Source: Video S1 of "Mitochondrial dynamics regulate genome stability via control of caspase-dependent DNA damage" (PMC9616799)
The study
The authors put cultured cells under apoptotic stress, using ABT-737, a drug that neutralizes the anti-apoptotic proteins BCL-2, BCL-xL and BCL-w. They examine how mitochondrial function and mitochondrial fission and fusion relate to outer membrane permeabilization and DNA damage.

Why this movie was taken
It follows mitochondrial shape and outer membrane integrity over time in the same living cells. U2OS human osteosarcoma cells express cytosolic FKBP-GFP (cytoGFP, green) and FRB-mCherry targeted to the mitochondrial inner membrane (mito-mCherry, red). A chemical dimerizer is present, so the two proteins can bind where the outer membrane has lost integrity, bringing GFP onto that mitochondrion. Cells were treated with 10 μM ABT-737. Live Airyscan confocal imaging. Left to right: green, red, merge. The printed clock runs from 120 to 252 min, about 2 min per frame if evenly spaced. The bar is probably 10 µm, as in the matching figure; its length is not stated for the movie.

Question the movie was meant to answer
Does the distribution of cytoGFP relative to the mitochondria change during treatment, and if so when, at which mitochondria, and how does this relate in time to their shape?

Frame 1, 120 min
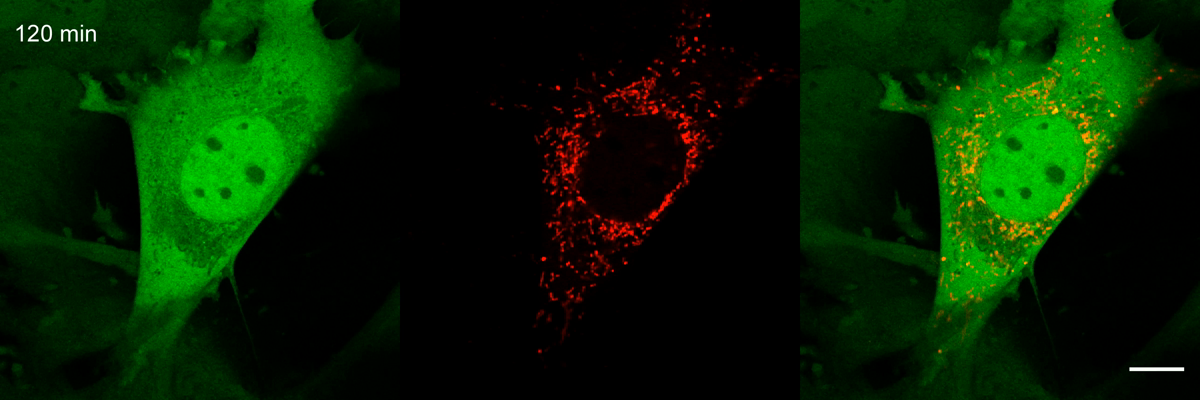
This osteosarcoma cell keeps the pore formers BAX and BAK restrained with anti-apoptotic BCL-2 proteins. ABT-737 has now been disabling BCL-2, BCL-xL and BCL-w for two hours, presumably if the clock starts at drug addition. It does not block MCL-1, which in other cells can hold back full permeabilization, and in earlier work ABT-737 breached only a minority of mitochondria in U2OS cells without killing them [PMC4352766]. The reporter tests this one organelle at a time: an intact outer membrane should keep cytosolic FKBP-GFP away from FRB-mCherry on the inner membrane, whereas a breach lets the dimerizer trap GFP there.

Most mitochondria look sealed. CytoGFP is diffuse through cytoplasm and nucleus, sparing the nucleoli, and on average is slightly dimmer where mito-mCherry is bright, as expected if the organelles exclude it. The orange in the merge therefore mostly reflects mCherry over diffuse GFP. A compact mitochondrion at the upper nuclear border differs: cytoGFP there is about 30% above its surroundings. It is a candidate breach, but one frame can't establish it. The mitochondria crowd around the nucleus, mostly as short rods and dots with some longer tubules, so the network is already rather fragmented. Without an untreated frame, I can't say whether the drug caused that. The cell is still spread and attached, with a smooth oval nucleus and no obvious apoptotic collapse.

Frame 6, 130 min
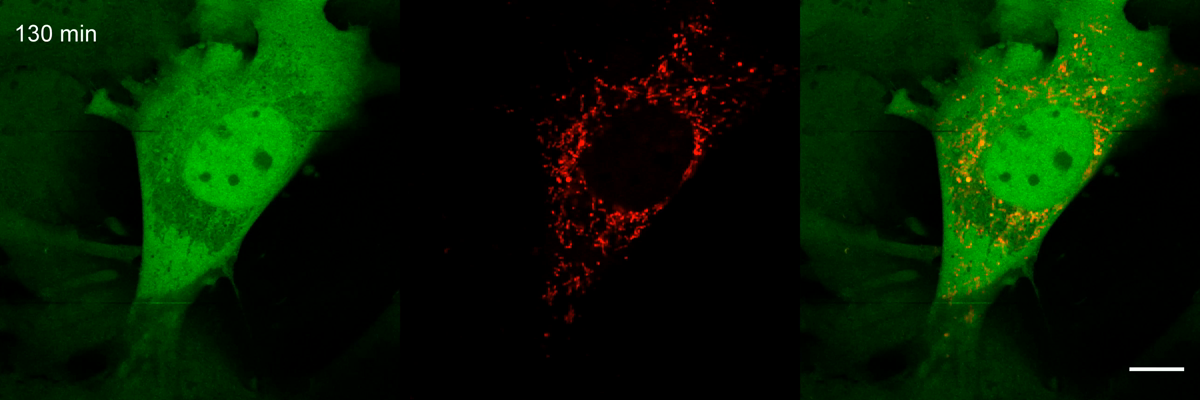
A very few mitochondria now appear to have lost outer membrane integrity while the great majority still exclude cytoGFP. A rounded mitochondrion left of the nucleus carries no visible GFP spot near that place at 120 or 122 min, then from 124 to 130 min holds cytoGFP about 45% above its surroundings, exactly on its mito-mCherry. The compact body from the upper nuclear border stays 20–40% GFP-rich as it travels into the upper arm, and a third, below the nucleus, is GFP-rich from 126 to 130 min. A merely dense mitochondrion should displace cytosol and look darker, so recruitment is the best reading, though an autofluorescent lysosome can't be excluded. No neighbour follows, so any breach stays local. The rounded one, probably about 1 µm wide, may have come into focus already breached, so I can't say whether rounding came first.

The mitochondria keep rearranging: the band squeezed between the nucleus and the nearby cell edge thins, while short rods and dots shift elsewhere. This probably reflects transport along microtubules, with some movement through the focal plane; no net fragmentation is evident. The cell also extends a broad flap from its upper margin, so its actin machinery still works and, despite the drug, it has not begun to collapse.

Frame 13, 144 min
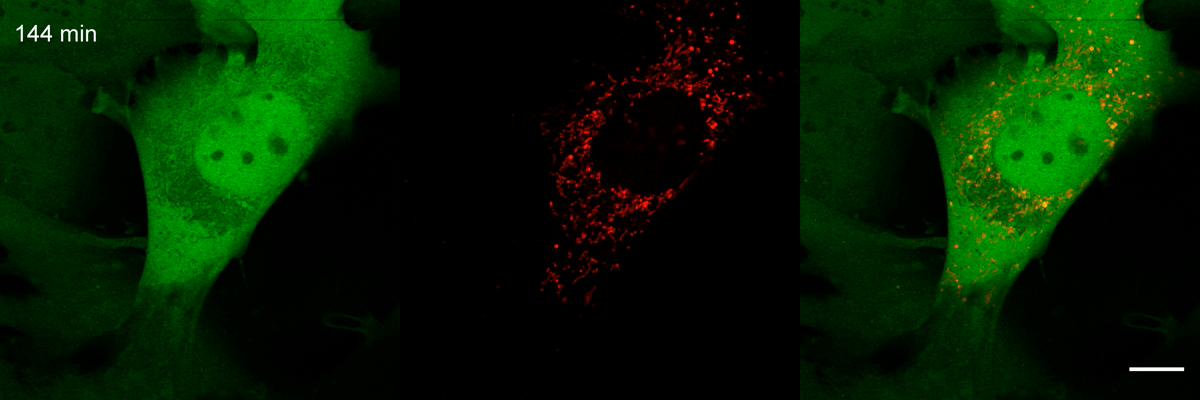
A small minority of mitochondria continue to hold cytoGFP while most exclude it. The rounded mitochondrion left of the nucleus keeps its GFP through 134 min, then the excess falls to about 25% by 138 min and is lost, perhaps through focal change or dilution by fusion. A second compact body nearby is GFP-rich from 136 min, and one in the crowd at the lower nuclear border from 136 min reaches about 40% above its surroundings at 144 min, over a bright mito-mCherry body. These are probably further local breaches; they don't fill in a mitochondrial pattern. CytoGFP remains dimmer in the zone below the nucleus, probably because organelles occupy much of the volume there.

Mitochondrial shape may also be changing more widely. In the arm above the nucleus, mitochondria become more dot-like from about 140 min, while thin rods persist below it. Fission, or swelling and rounding, would both fit, as would a small focal shift, suggested by faint mito-mCherry over the nucleus. Most of these dots gain no visible GFP, so roundness alone does not mark a breach.

The cell also withdraws the flap on its upper margin, leaving narrow stubs between dark gaps, so that extension was transient. Since it stays spread and the nucleus stays smooth, this looks like ordinary edge remodelling rather than apoptotic collapse.

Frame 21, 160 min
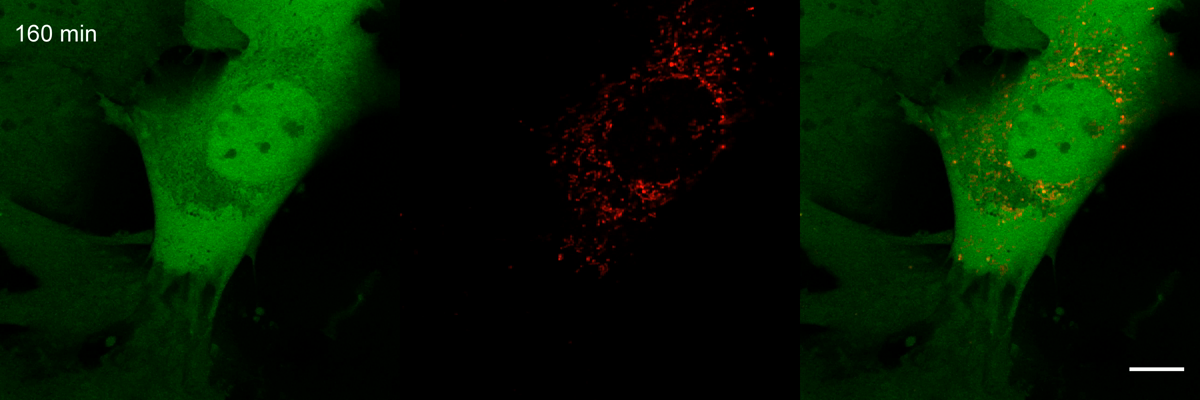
Most mitochondrial outer membranes keep cytoGFP out 40 minutes into the movie, and the few GFP-positive mitochondria are not multiplying. The compact body left of the nucleus is still GFP-rich at 146–148 min but no longer clearly so by 150 min. The patch at the lower nuclear border remains GFP-rich on and off to 160 min, weaker than at 144 min, and its position within a crowd makes one organelle hard to follow. A dot in the upper arm is bright in cytoGFP only at 158 min, too briefly to call a breach. If these are local breaches, they have not set off a wave through their neighbours.

The shift toward dots that I suggested in the upper arm was not sustained: short rods and curved tubules lie there again, so focus or ordinary motion now explains it better than progressive fission. Mitochondria thin out slightly in the lower cytoplasm and left of the nucleus, probably through transport or leaving the focal plane.

The cell itself is shifting toward its upper arm. Its nucleus moves that way and turns slightly, the upper-left margin draws in, and the lower end retreats, leaving stretched strands. This gradual change resembles tail retraction during migration, although early drug-induced detachment can't be excluded. The nucleus remains smooth and uncondensed.

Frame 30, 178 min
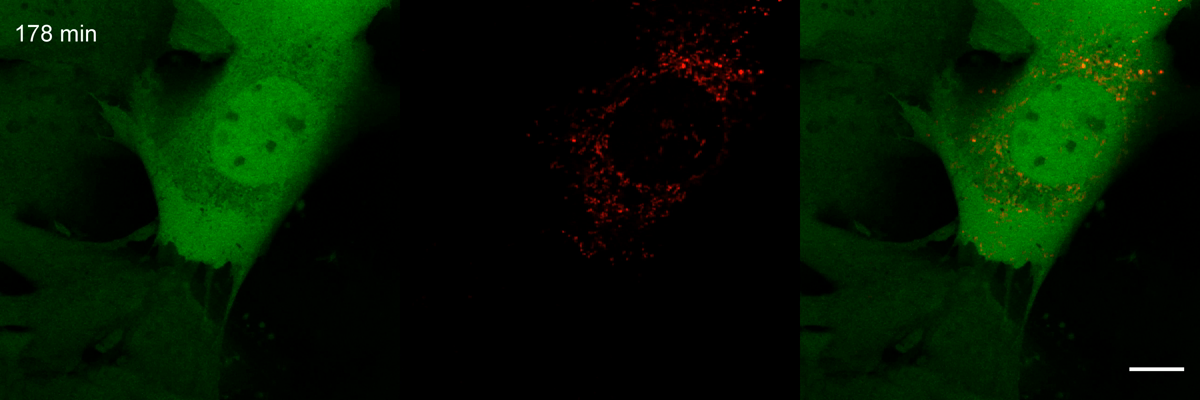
Nearly an hour into the movie, most outer membranes still exclude cytoGFP, which is slightly dimmer over mitochondria than beside them. The GFP-rich patch at the lower nuclear border is last seen at 166 min, after which the mitochondrial cluster there disperses. A bright dot in the upper arm carries cytoGFP at 166 min only. From 168 to 178 min I see no convincing recruitment, so the small GFP-positive group has not grown. Those organelles may have left the focal plane, fused or been removed; the movie can't tell which, and a weakly loaded one could still be hidden in the bright cytosolic pool.

The mitochondria redistribute: they largely leave the nuclear flank facing the near cell edge and gather more densely in the upper arm, where several look like bright, compact dots by 176–178 min. Rounding or fission would fit, but so would crowding or a focal shift, and short rods persist beside and below the nucleus. These compact dots show no GFP recruitment, so their rounding, if real, does not report a breach.

The lower margin keeps retreating, turning scalloped between thinning strands. This fits continued tail retraction as some adhesions hold, though drug-induced detachment remains possible. The nucleus stays smooth and uncondensed.

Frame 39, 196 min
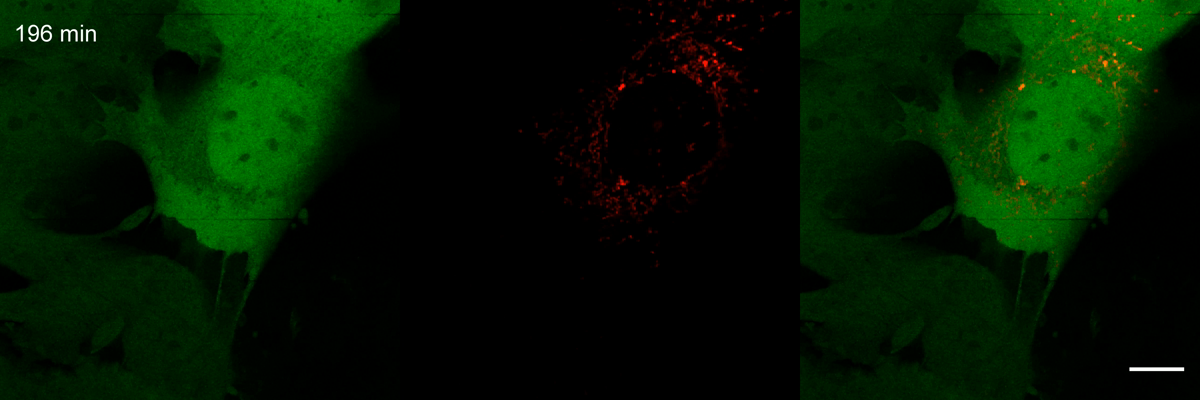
The outer membranes of most mitochondria apparently still exclude cytoGFP at 196 min: it stays diffuse in cytoplasm and nucleus and is dimmer over mitochondria than beside them. One compact body in the upper arm coincides with cytoGFP about 35% above its surroundings at 180 and 182 min, but the match fades by 184 min, so it could be a brief view of a breached mitochondrion or a chance overlap. The other bright bodies lack a clear GFP counterpart, so their orange in the merge reflects strong mCherry over diffuse GFP.

The mitochondria look more mixed in shape. Bright, compact bodies persist in the upper arm through 192 min, making a rounded subset more credible than a single-frame focal shift, and a similar body stays at the upper-left nuclear border from about 188 min. Meanwhile, thin threads and short rods line the nucleus, so the network has not fragmented uniformly. The compact bodies could be swollen, clustered or end-on mitochondria. Mitochondria also return along the flank facing the near cell edge, so their earlier departure was temporary.

The lower cytoplasm loses roughly half of its mitochondrial density relative to the rest of the cell as its scalloped margin keeps retreating, consistent with slow tail retraction. The nucleus remains smooth and uncondensed.

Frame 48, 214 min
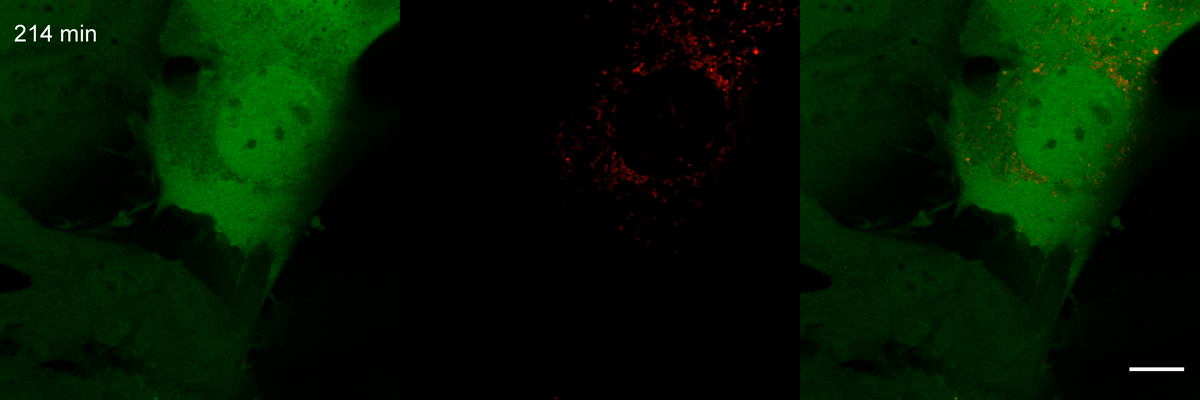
The outer membranes of most mitochondria still appear to keep cytoGFP out at 214 min. It remains diffuse, with no mitochondrial pattern even where mitochondria are densest. One compact, yellowish spot persists from about 200 to 214 min in the cytoplasm left of the nucleus. Its cytoGFP is about 20% above its surroundings at 202 and again at 214 min but scarcely raised from 206 to 210 min, so it is a much weaker case than the rounded mitochondrion of 124–134 min and may simply be mCherry over cytosol.

The mitochondria don't progress toward uniform rounding. The bright body at the lower nuclear border is gone by 200 min, replaced there by thin rods, and the one at the upper-left border, still present at 210 min, is no longer distinct by 214 min. That weakens my case for stable swelling and favours transient clustering, end-on views or focal changes. By 214 min, short mitochondria gather at the lower-left nuclear border, probably through transport.

The cell withdraws its spiky left protrusions while its nucleus stays smooth, so it is still remodelling its edges rather than collapsing.

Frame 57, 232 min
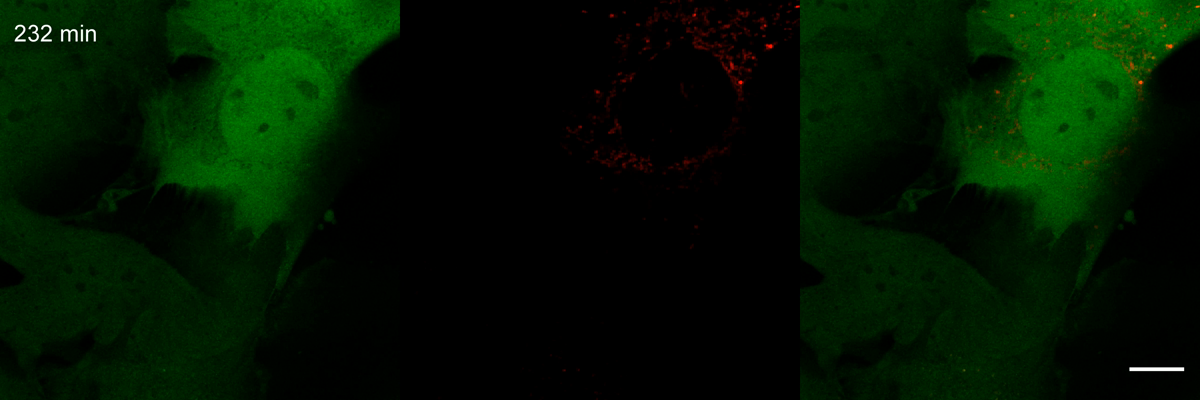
The outer membranes of most mitochondria still appear to hold at 232 min: cytoGFP remains diffuse in cytoplasm and nucleus, and even the densest mito-mCherry has no matching GFP pattern. The yellowish spot left of the nucleus stays visible on and off to about 228 min. At 224–226 min a short cytoGFP streak, more than 30% above its surroundings, touches it, but the streak is longer than the mitochondrion, lies among fibrous features of the thin left cytoplasm and is gone by 228 min. Brief recruitment is possible; an overlapping cell-surface fold is at least as likely. Mito-mCherry has also faded strongly, so a breach on a dim mitochondrion would now be hard to recognize.

The mitochondria keep redistributing. The cluster at the lower-left nuclear border loosens after 220 min into a thin arc of short rods beneath the nucleus, probably through transport. A bright, compact body sits at the nuclear border facing the near cell edge from 224 to 232 min; it could be rounded, clustered or end-on, and it has no clear GFP match. Short rods persist beside it, so there is still no progressive, cell-wide fragmentation.

The cell's lower margin retreats further, leaving tapering points and fine strands where adhesions probably still hold, while the nucleus edges toward the upper arm. With that nucleus smooth and uncondensed, slow tail retraction remains the better reading than apoptotic collapse.

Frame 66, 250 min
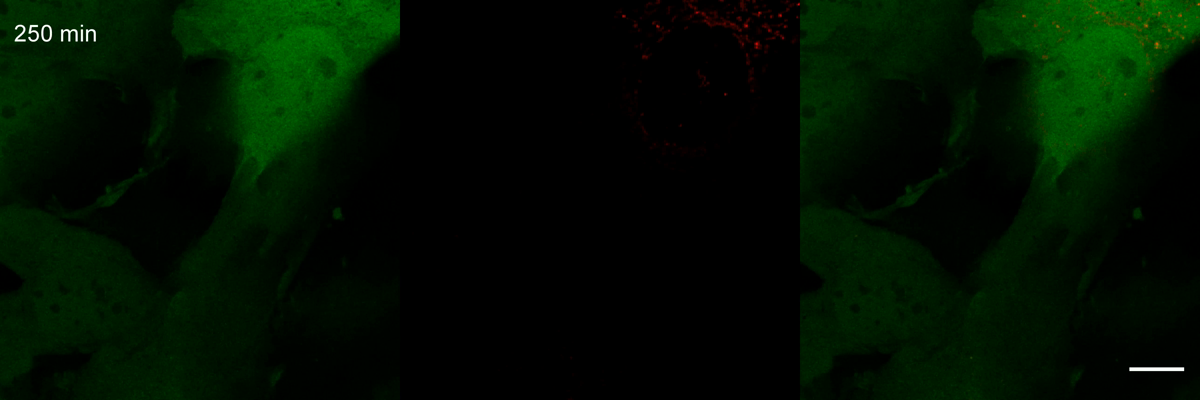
The cell abruptly lets go of its left and lower cytoplasm. Its spiky margin is still anchored at 242 min, but by 244 min it has pulled in close to the nucleus, and the lower end narrows to a point. Adhesions probably failed together under actomyosin tension. That is faster than the slow tail retraction I described, so detachment under drug stress is harder to dismiss, although migrating cells also release tails suddenly. There is no blebbing or nuclear condensation.

Most outer membranes still appear to exclude cytoGFP, which stays diffuse. A small speck near the retracting lower end is slightly GFP-rich at 244 min, but its mito-mCherry is weak and it fades, so it is not convincing recruitment. A thin mito-mCherry thread and a few dots stay over the nucleus through 250 min; they are probably mitochondria lying above, below or in a fold of it.

Mitochondria beside and below the nucleus become sparse while others remain in the upper arm. Beside the nucleus there, they briefly line up in a ring, probably about 5 µm wide, that is clearest at 244 min and open again by 246 min. Many organelles form it, so it is an arrangement around something unlabelled rather than one swollen mitochondrion. The nuclear border and nucleoli also blur, so thickening of the cell or focal drift probably hides some mitochondria and weak GFP signals.

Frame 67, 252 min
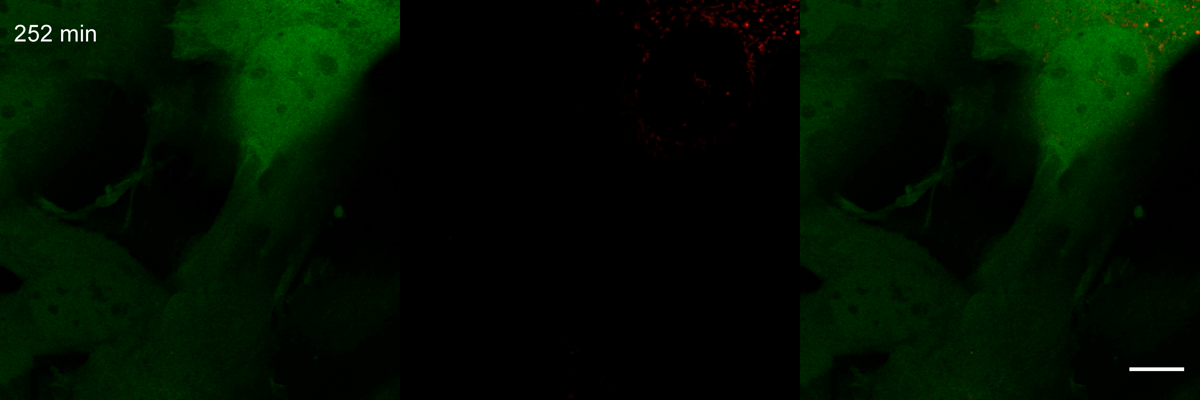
The outer membranes of most mitochondria appear to hold to the end of the movie. At 252 min cytoGFP is still diffuse through cytoplasm and nucleus, without a bright match to the mito-mCherry bodies crowded in the upper arm. Many of these look like dots, with short rods among them, but similar dots have come and gone throughout, so I can't claim a late wave of fission. The few GFP-positive mitochondria seen mainly before about 150 min have not been followed by spreading permeabilization. MCL-1 probably still restrains BAX and BAK in most organelles, although the movie can't test that. Mito-mCherry is now so faded that a few leaky organelles could go unnoticed.

The thread and dots over the nucleus persist from 250 to 252 min in mito-mCherry, so they are probably mitochondria above, below or in a fold of it.

The cell keeps its forked lower tip, while strands left of it shift and thin. Its nucleus remains uncondensed, so retraction has not become apoptotic collapse.

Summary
Anti-apoptotic BCL-2 proteins restrain BAX and BAK, which otherwise open the mitochondrial outer membrane. ABT-737 disables BCL-2, BCL-xL and BCL-w but spares MCL-1, so partial failure is possible; earlier work found ABT-737 breaching only a minority of mitochondria in U2OS cells without killing them [PMC4352766]. A breach should let the dimerizer hold cytosolic FKBP-GFP on inner-membrane FRB-mCherry.

From 120 to 252 min, cytoGFP stays diffuse in cytoplasm and nucleus and is slightly dimmer over mitochondria than beside them, so most outer membranes hold. A very few mitochondria, mainly before about 150 min, do carry excess cytoGFP. Mitochondria are already mostly short rods and dots at 120 min. They rearrange repeatedly: dots appear in the upper arm at about 140 min, rods return by 160 min, bright compact bodies come and go from 176 min, and thin rods line the nucleus at 232 min. No lasting net fragmentation develops.

The cell meanwhile shifts toward its upper arm. Its lower end retreats gradually, and its left and lower cytoplasm pull in abruptly between 242 and 244 min. The nucleus remains uncondensed and no blebbing is seen, so the cell has not reached overt apoptosis, although the retraction may include drug-induced detachment.

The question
CytoGFP does not shift onto the mitochondrial population, but it probably does onto a tiny minority, roughly one or two at a time among about 180 resolved mitochondrial spots. The clearest is a rounded mitochondrion left of the nucleus, first GFP-positive at 124 min, about 45% above its surroundings, and followed to about 138 min. Others are a compact body travelling from the upper nuclear border into the upper arm (120–134 min), another left of the nucleus (136–148 min), and a patch at the lower nuclear border (136–166 min, strongest at 144 min). After about 152 min, matches are no more frequent than chance overlap, and the yellowish spot left of the nucleus from 200 to 228 min is unconvincing. There is no spread to neighbours.

The clearest positives are compact or rounded, fitting a link between breach and fragmented shape, but most equally compact mitochondria exclude GFP, so roundness is not sufficient. No fission was seen just before recruitment, and some candidates were already positive at the first frame, so the order of shape change and breach stays unresolved. Fading mito-mCherry, focal change, possible autofluorescence and the absence of untreated or fully permeabilized cells limit this answer, most of all late in the movie.

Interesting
First, mitochondria become sparse in the lower cytoplasm well before its final release: relative to the rest of the cell, their density there halves by 196 min and is about a fifth by 232 min. Losing local ATP supply might weaken adhesion, or both may follow from the cell repolarizing. The order is fairly clear, though focus may contribute; the cause is speculative. Local ATP sensors, or blocking mitochondrial transport with and without drug, would test it.

Second, the cell's left and lower cytoplasm withdraw within about 2 min after prolonged slow retreat. Adhesions probably fail together under tension. I am confident of the sudden withdrawal but unsure of drug involvement. Paxillin imaging, myosin inhibition, a vehicle control and caspase inhibition would separate migration from early death signalling.

Third, a GFP-poor zone sits below the nucleus at 120 and 144 min, with mitochondria mainly around it, and a similar zone lies left of the nucleus from 196 to 232 min. ER, Golgi or lysosomes might exclude cytoGFP there and move with the turning nucleus, but cell thickness could explain it. I am only moderately confident; organelle markers and z-stacks would tell.

